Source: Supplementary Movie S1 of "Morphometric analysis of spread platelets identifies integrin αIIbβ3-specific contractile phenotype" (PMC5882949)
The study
The authors image human platelets seeded on surfaces coated with adhesion proteins and use automated image analysis to measure how actin fibres and adhesion sites are arranged in single cells, and how this depends on adhesion receptors, ligand and substrate stiffness.

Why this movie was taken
Most of the study uses fixed samples, so living platelets were filmed first to choose a seeding time. Washed human platelets were pre-incubated for 15 min with SiR-actin, a cell-permeable F-actin dye, and seeded on a fibrinogen-coated surface. Single panel, greyscale; brighter means more F-actin label. No drug treatment is stated for this movie, and whether ADP was present is not stated. The printed clock runs from 00:00:00 to 00:33:00 h (33 min) over 100 frames, about 20 s apart if evenly spaced. Scale bar 5 µm. Background noise looks much stronger in the first frame than in the last, so display contrast may not be constant and brightness should be compared between frames with care.

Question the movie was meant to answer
How does F-actin in platelets change over time after they meet the surface, and does its arrangement become stable, and if so when?

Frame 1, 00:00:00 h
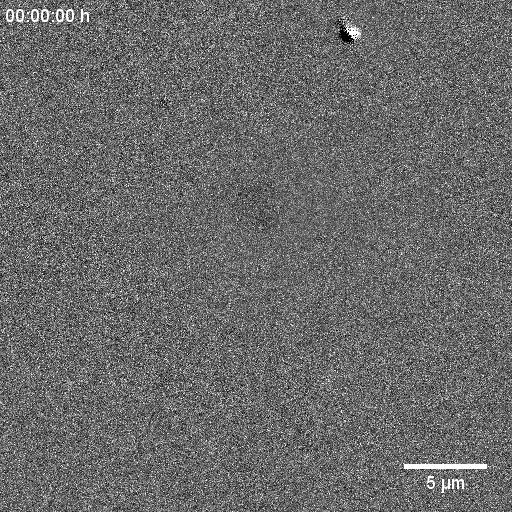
Platelets are small anucleate fragments, 2-3 µm across, that carry a marginal microtubule ring and a large store of unpolymerised actin. In other work, immobilised fibrinogen is bound by integrin αIIbβ3, which signals through Src-family kinases, Syk and Rho-family GTPases. Monomers are then polymerised into filopodia and Arp2/3-dependent lamellipodia as the disc flattens, and myosin IIA pulls filaments into bundles anchored at integrin adhesions through talin and vinculin. That machinery lets a platelet cover a wound and pull on fibrin. SiR-actin reports only the filaments; it is a jasplakinolide derivative, so it may stabilise them slightly. The experiment asks how quickly this network assembles after contact, and whether it settles into an arrangement steady enough to justify fixing cells at a chosen time.

At time zero no platelet has recognisably engaged the fibrinogen in this field: no rim, filopodia or fibres rise above the noise, and the faint darker patch near the centre has no actin structure. The platelets are probably still settling, although a weakly labelled cell could be lost in this noise. The compact spot near the upper edge pairs bright with dark, so I would not call it a platelet. This is the baseline before detectable adhesion.

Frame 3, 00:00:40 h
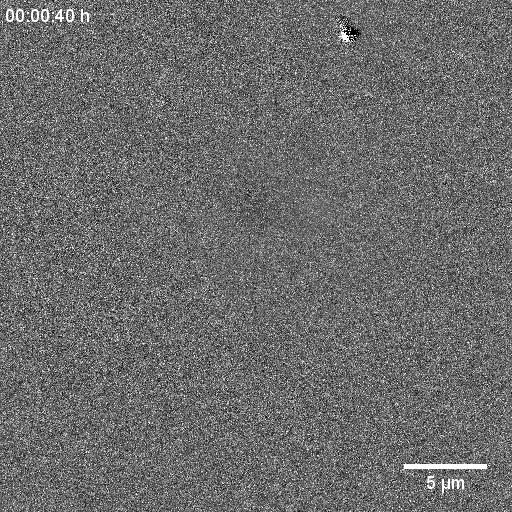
No platelet has begun assembling detectable F-actin on the fibrinogen during these 40 s: the field still lacks a rim, filopodia or fibres, and the differences between frames are no larger than noise. The platelets are probably still sinking through the medium. Any that have touched down may still be in a lag while αIIbβ3 binds enough ligand to start signalling, with too few labelled filaments to rise above background.

The faint darker patch near the centre, with a slightly smoother area beside it, persists in all three frames, so it is not random noise. It has no actin structure and does not grow; uneven illumination or background correction could explain it, though I cannot exclude a platelet hovering out of focus. The spot near the upper edge swaps its bright and dark sides while staying in place, which strengthens the case that it is an image-processing artefact rather than a cell.

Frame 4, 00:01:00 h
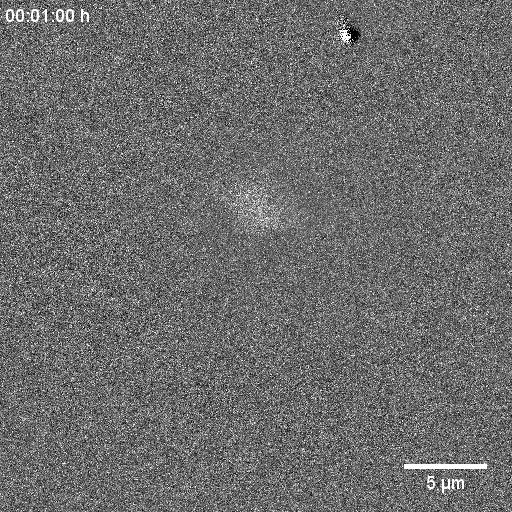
A platelet has probably just arrived at the fibrinogen. Within the last 20 s, a diffuse patch of SiR-actin signal about 3 µm across, the size of an unspread platelet, has risen above the noise near the centre. It has no sharp edge, filopodia or fibres, so the cell is probably still rounded or discoid, making its first contacts or lying just above the focal plane. The signal could come from filaments already in the resting cortex coming into focus, from new polymerisation as αIIbβ3 begins to signal, or from both; one frame cannot separate these. The sudden appearance without outward growth makes arrival the simpler explanation, and the patch must persist to confirm it.

The patch lies where the faint darker area was, so I now favour a platelet hovering out of focus there over uneven illumination, with image processing perhaps turning its blur dark. No spreading is visible yet.

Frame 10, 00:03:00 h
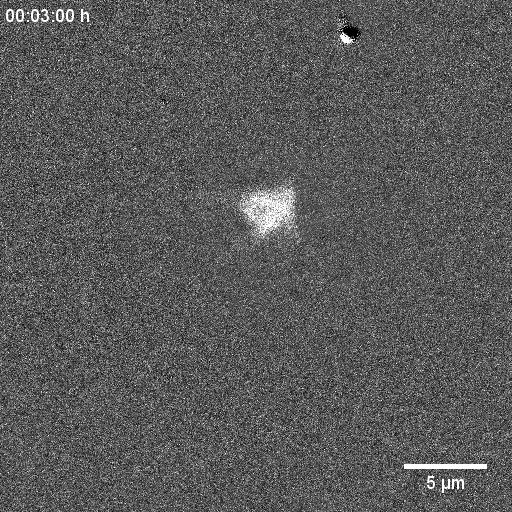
The platelet has stayed and is now attaching to the fibrinogen, which confirms its arrival. Until about 2:00 its SiR-actin signal is faint, changes outline between frames and drifts by a little under 1 µm, as expected of a loosely tethered cell. From 2:20 it holds its position, and its signal stands out much more strongly from the noise, with a sharper edge. The platelet is probably settling fully into focus while αIIbβ3 bonds accumulate and trigger new actin polymerisation; the frames cannot apportion the gain between the two.

By 3:00 the body is angular, with short corners extending on one side, probably early filopodia or small protrusions held at adhesion points. The platelet is still only about 3.5 µm across, no wider than its earlier blur, so actin has become more distinct before any clear spreading. No fibres, rim or central node are resolved, and the network is far from a stable arrangement.

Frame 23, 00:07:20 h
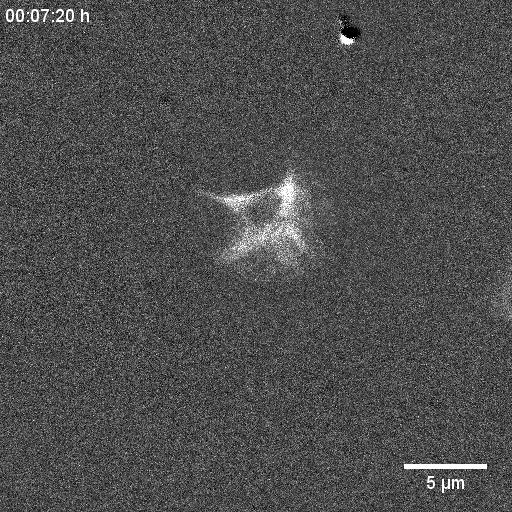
The platelet is now spreading and reorganising its F-actin from a compact mass into bundles running between anchored corners. Arms extend fastest from 3:00 to about 4:20, when the short corners lengthen into four arms, supporting the earlier reading of them as early protrusions. The arm tips then largely hold their positions, probably fixed by αIIbβ3 adhesions, with the dense actin roughly 7 µm across.

From about 4:20 a shallow actin-poor area opens between the arms; it deepens steadily and widens to about 1 µm as the signal concentrates into bands around it. The inward-curved edges between tips suggest contractile tension, probably from myosin IIA, pulling against the adhesions. Organelles gathering centrally could also exclude filaments there; this label cannot tell.

Along two sides a faint veil, probably a thin Arp2/3-driven lamellipodium, appears by 3:40. One edge of it advances about 1.5 µm and then stops near 6:00, giving a rounded outline about 8 µm across while most dense actin still sits in the star. The cell therefore seems to stake out its area early and fill it afterwards.

A diffuse signal at 5:00, fading by 5:20, is probably a platelet that failed to attach; another at the field's edge at 7:20 is probably a second platelet arriving.

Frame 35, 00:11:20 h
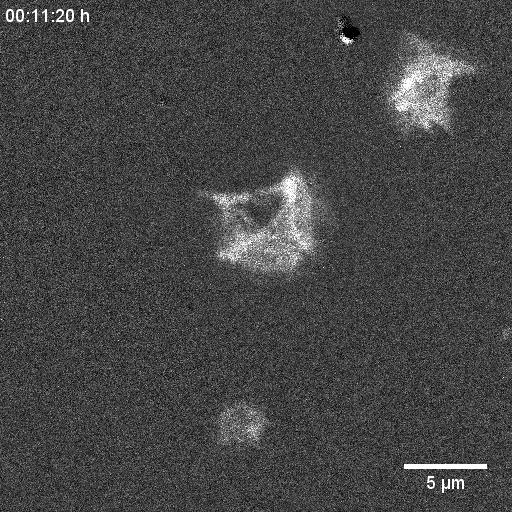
The first platelet is now filling in more than extending. Its corners and the outer limit of its veil stay close to where they were, but the veil between the arms gains F-actin, turning the star into a polygon. Arp2/3-driven growth of the network between adhesions is the likely cause, although in other work SiR-actin binds more slowly than actin polymerises (PMC10465724), so dye catching up could add to the gain. The bands along its sides and the actin-poor area, about 2 µm wide, persist, so the layout is steadying while the network still thickens.

A second platelet repeats the sequence. It is probably the one seen at the field's edge at 7:20: single diffuse signals at 7:40 and 8:00 lie along a path that covers 6-7 µm, 6 µm and then 2 µm per 20 s, as expected of a platelet skimming the surface before it catches at 8:20. At 9:20 it has bright peripheral foci, probably early adhesion-linked actin clusters. It is angular by 10:00, and by 11:20 it has arms and a weak central clearing, roughly 3 min after catching. The first cell took a similar time from its first appearance, so the program seems timed from each cell's own contact, not from seeding.

A third platelet arrives at 11:00 and is still rounded. A small spot that appears at the field's edge at 8:40 could be part of a cell outside the view.

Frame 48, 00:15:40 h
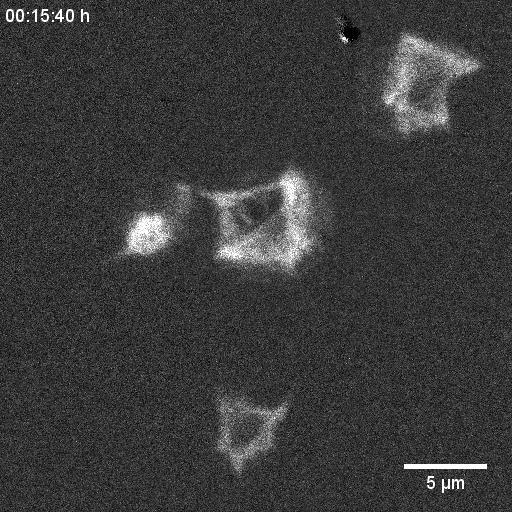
The first platelet is now consolidating its F-actin. Its corners hold, while the bowed dense edge between the two lower ones straightens, and from about 14:20 a straight, dense band joins them. The faint outer limit of the veil stays in place just beyond that band, so actin is being gathered inside an existing margin rather than the edge retracting; myosin IIA bundling between αIIbβ3 adhesions is the likely cause. The second platelet likewise keeps its main corners while its clearing becomes better framed.

The third platelet is angular by 12:40, extends arms by 13:20 and has a hollow frame by 14:20, about 3 min after arriving. This supports timing from each cell's own contact, although it spans only 4-5 µm.

Two more platelets land beside the first at 15:00, one bright and one very faint. By 15:40 the bright, fourth platelet is a dense body with a thin process, and the faint, fifth one is a small patch between it and the first cell's tip; contact among them is unresolved.

Several other diffuse signals, at 12:20, 13:00, 13:40 and 15:00, each last a single frame. They are probably platelets touching down or passing close without enough integrin bonds to stay, so landing alone does not commit a platelet to spreading.

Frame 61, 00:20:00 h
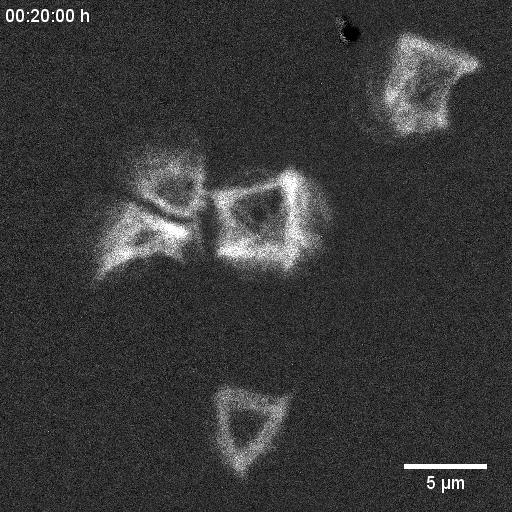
The two newest platelets are spreading while the older ones mostly refine existing F-actin frames. The fifth is a distinct round body about 2 µm wide by 16:20, flattens by 18:00 and has a hollow frame by about 19:00-19:20, roughly 4 min after its first faint trace. The fourth hollows much sooner: a shallow slit opens by 16:20, little more than a minute after it appears and while the body is still compact, then deepens to about 19:40. Hollowing therefore has no fixed delay. The fourth also gains an anchored corner and an inward-curved free edge that suggests myosin tension.

The fifth spreads mainly into open surface, with a diffuse outer margin but a sharp actin border facing the fourth. A narrow dark gap persists between them, probably because each blocks the other's lamellipodium; their membranes could still touch, as only F-actin is labelled.

The first and second platelets keep their corners and bands, although faint veils extend beyond the bands and the second's is still creeping outward, so stable frames coexist with active edges. The third loses its notched outline and becomes a straighter triangle, probably as actomyosin bundles tighten between fewer dominant adhesions.

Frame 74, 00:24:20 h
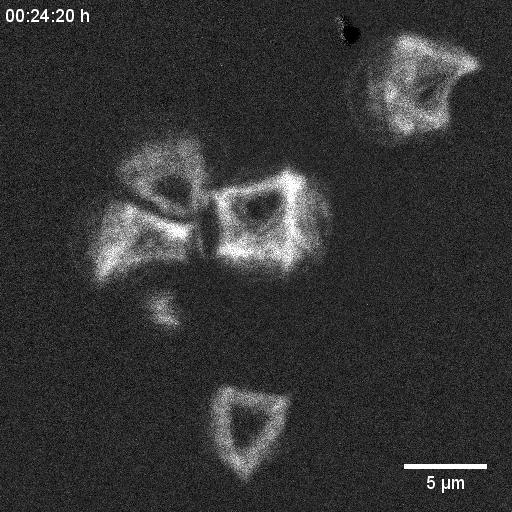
The older platelets now keep a stable frame while actin is redistributed at their free edges. The first and second hold their corners and main bands for these 4 min, and the third changes only slightly, mostly by thickening, which is the best evidence so far of a settled arrangement.

The second's veil lies about 1 µm beyond its band and carries a faint curved rim. This rim creeps outward by less than 0.5 µm and has nearly stopped by about 23:20, while an actin-poor strip separates it from the band. It is probably a slowing lamellipodial margin. Transverse arcs moving inward are less likely, because no inward movement shows. In the first, F-actin fills part of the clearing from below, so the interior is not fixed.

The two younger platelets are still maturing. The fifth fans into open surface as its diffuse margin firms, leaving its clearing off-centre near its neighbours. The fourth fills between its arms and its clearing becomes clearly shallower, so hollowing need not be an endpoint. The gap between them persists, supporting mutual blocking.

A sixth, patchy body about 2 µm wide appears only at 24:20, probably a platelet landing.

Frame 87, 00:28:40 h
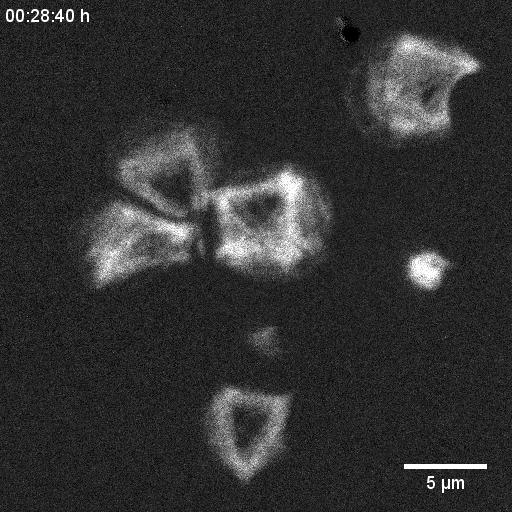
The older platelets now hold their adhesion-anchored layout while F-actin inside it keeps remodelling. The first and third barely change, apart from thickening and the first's shifting veil. The second keeps its corners, but its inner band blurs as F-actin fills in and its clearing shrinks. Stability therefore belongs to the anchor points and main outline, not to every filament.

The fifth platelet converts its diffuse fan into a triangular frame: straight bands sharpen around a larger clearing, most clearly from 27:20. Myosin IIA probably bundles lamellipodial actin between αIIbβ3 adhesions, about 12 min after it first appeared, so refinement far outlasts first hollowing. From about 26:20 a new faint veil grows out beyond one side of this frame, facing open surface.

The sixth platelet catches on its neighbour rather than spreading. From 24:40 to 26:40 a body of its size sits against the fourth's lower edge, changing shape from frame to frame, and it is gone by 27:00, probably a loose tether that broke.

At 27:20 a new platelet appears as an ellipse. It shifts just over 1 µm in the next 20 s, and by 28:40 it is compact, about 2 µm wide, much brighter and bears a short protrusion, probably settling and polymerising actin. Another faint body at 28:40 may be a fresh arrival.

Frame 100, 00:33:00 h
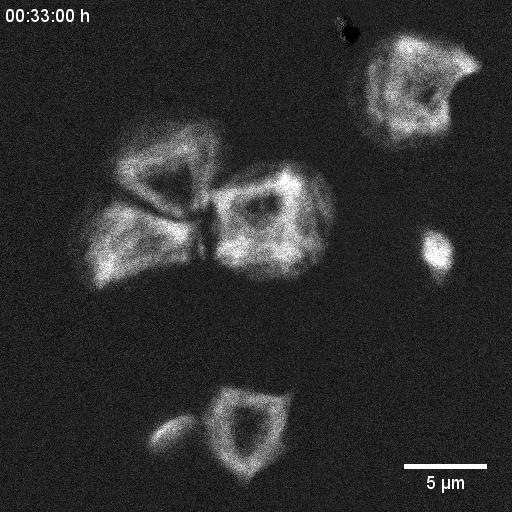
The anchored platelets end the movie with corners and main bands held, while F-actin still builds up at their free edges. Outside the fifth's frame, the veil on its open side gains actin until a second band runs parallel to the first, about 1 µm away. Curved bands also strengthen inside the second platelet's margin and along the first's. They brighten where they stand rather than travelling inward, so actin is probably accumulating under a stalled lamellipodial edge; myosin-driven condensation remains possible. The third changes little beyond thickening. Compared over 4 min intervals, the first four cells' patterns stop changing quickly about 6-13 min after each appears, whereas the fifth is still being refined.

The compact platelet does not spread at all: over 5 min after appearing it has lost its early protrusion, between 31:20 and 32:00 it shifts about 1 µm, and then it elongates, trailing a short tail. It is probably poorly anchored, or was activated before landing.

The faint body at 28:40 passes the fourth's lower edge by 29:20 and is gone at 29:40, and several later visitors also vanish. A slender body beside the third, present from 31:20, is probably a discoid platelet seen edge-on. Late arrivals mean that any fixation time captures mixed stages.

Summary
Platelets that land on fibrinogen convert a compact F-actin mass into bundles strung between anchored corners. αIIbβ3 adhesions probably fix the corners, Arp2/3-driven lamellipodia fill between them, and myosin IIA gathers actin into bands; the label shows only the filaments. The first platelet appeared at 1:00, held its position from 2:20, and extended four arms by about 4:20, when an actin-poor centre began to open. A faint veil marked a rounded outline about 8 µm across by about 6:00, and later dense actin filled that area rather than enlarging it much. Its veils filled in by 11:20, and a straight band closed one side by 14:20. Four more platelets followed: the second skimmed in from the field's edge and caught at about 8:20, the third appeared at 11:00, and the fourth and fifth at 15:00. Most hollowed 3-4 min after appearing, but the fourth did so in little over 1 min and later partly refilled. The third was a straight-sided triangle by 20:00, and the fifth was triangular by about 27:20. To 33:00 the older cells kept their corners and main bands while veils and curved bands built up at their edges. Many other arrivals lasted a frame or two, one clung to the fourth for about 2 min and left, and one stayed compact.

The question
The movie answers it partly. F-actin goes from a compact mass (3:00) through arms and a hollow polygon (11:20) to a frame of bundles. Compared over 4 min intervals, the first four cells' patterns stop changing quickly about 6-13 min after each appears; for the first three this is at about 14-17 min on the clock. The fifth is still being refined 18 min after its first trace. Stability is limited to the main layout, because veils, curved bands and clearings keep changing. In other work, force hotspots at platelet adhesions also emerge early and stay in place over about 30 min (PMC10465724), which fits the fixed corners seen here. Arrivals are staggered, so a fixation around 30 min would catch mostly organised cells plus some immature ones. Only five cells spread, SiR-actin may stabilise filaments and binds more slowly than actin polymerises (PMC10465724), display scaling changes through the movie, and filming ends at 33 min, so longer-term stability remains untested.

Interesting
Late veils and curved or parallel bands form outside an already settled frame (second cell from about 20:00, fifth after about 26:20, first cell late in the movie). They brighten in place instead of moving inward. This could mean a contractile frame beside a stalled protrusive margin that keeps gaining actin. I am fairly confident of the pattern, less so of the mechanism. Imaging labelled myosin IIA and Arp2/3 while inhibiting each would test it.

The fourth and fifth platelets keep a narrow gap in F-actin while the fifth spreads into open surface. Mutual blocking, fibrinogen already occupied, or active contact inhibition could explain it; confidence is moderate for the pattern, low for the cause. A membrane dye would show whether they touch, and micropatterned fibrinogen would separate the causes.

One compact, bright platelet shifts and elongates without spreading for over 5 min, while many visitors leave. Platelets may differ in activation or integrin function, but dye damage or activation before landing is possible. Confidence is low with so few cells. Calcium imaging, active-αIIbβ3 labelling and controlled ADP, with dye-free controls, would test this.

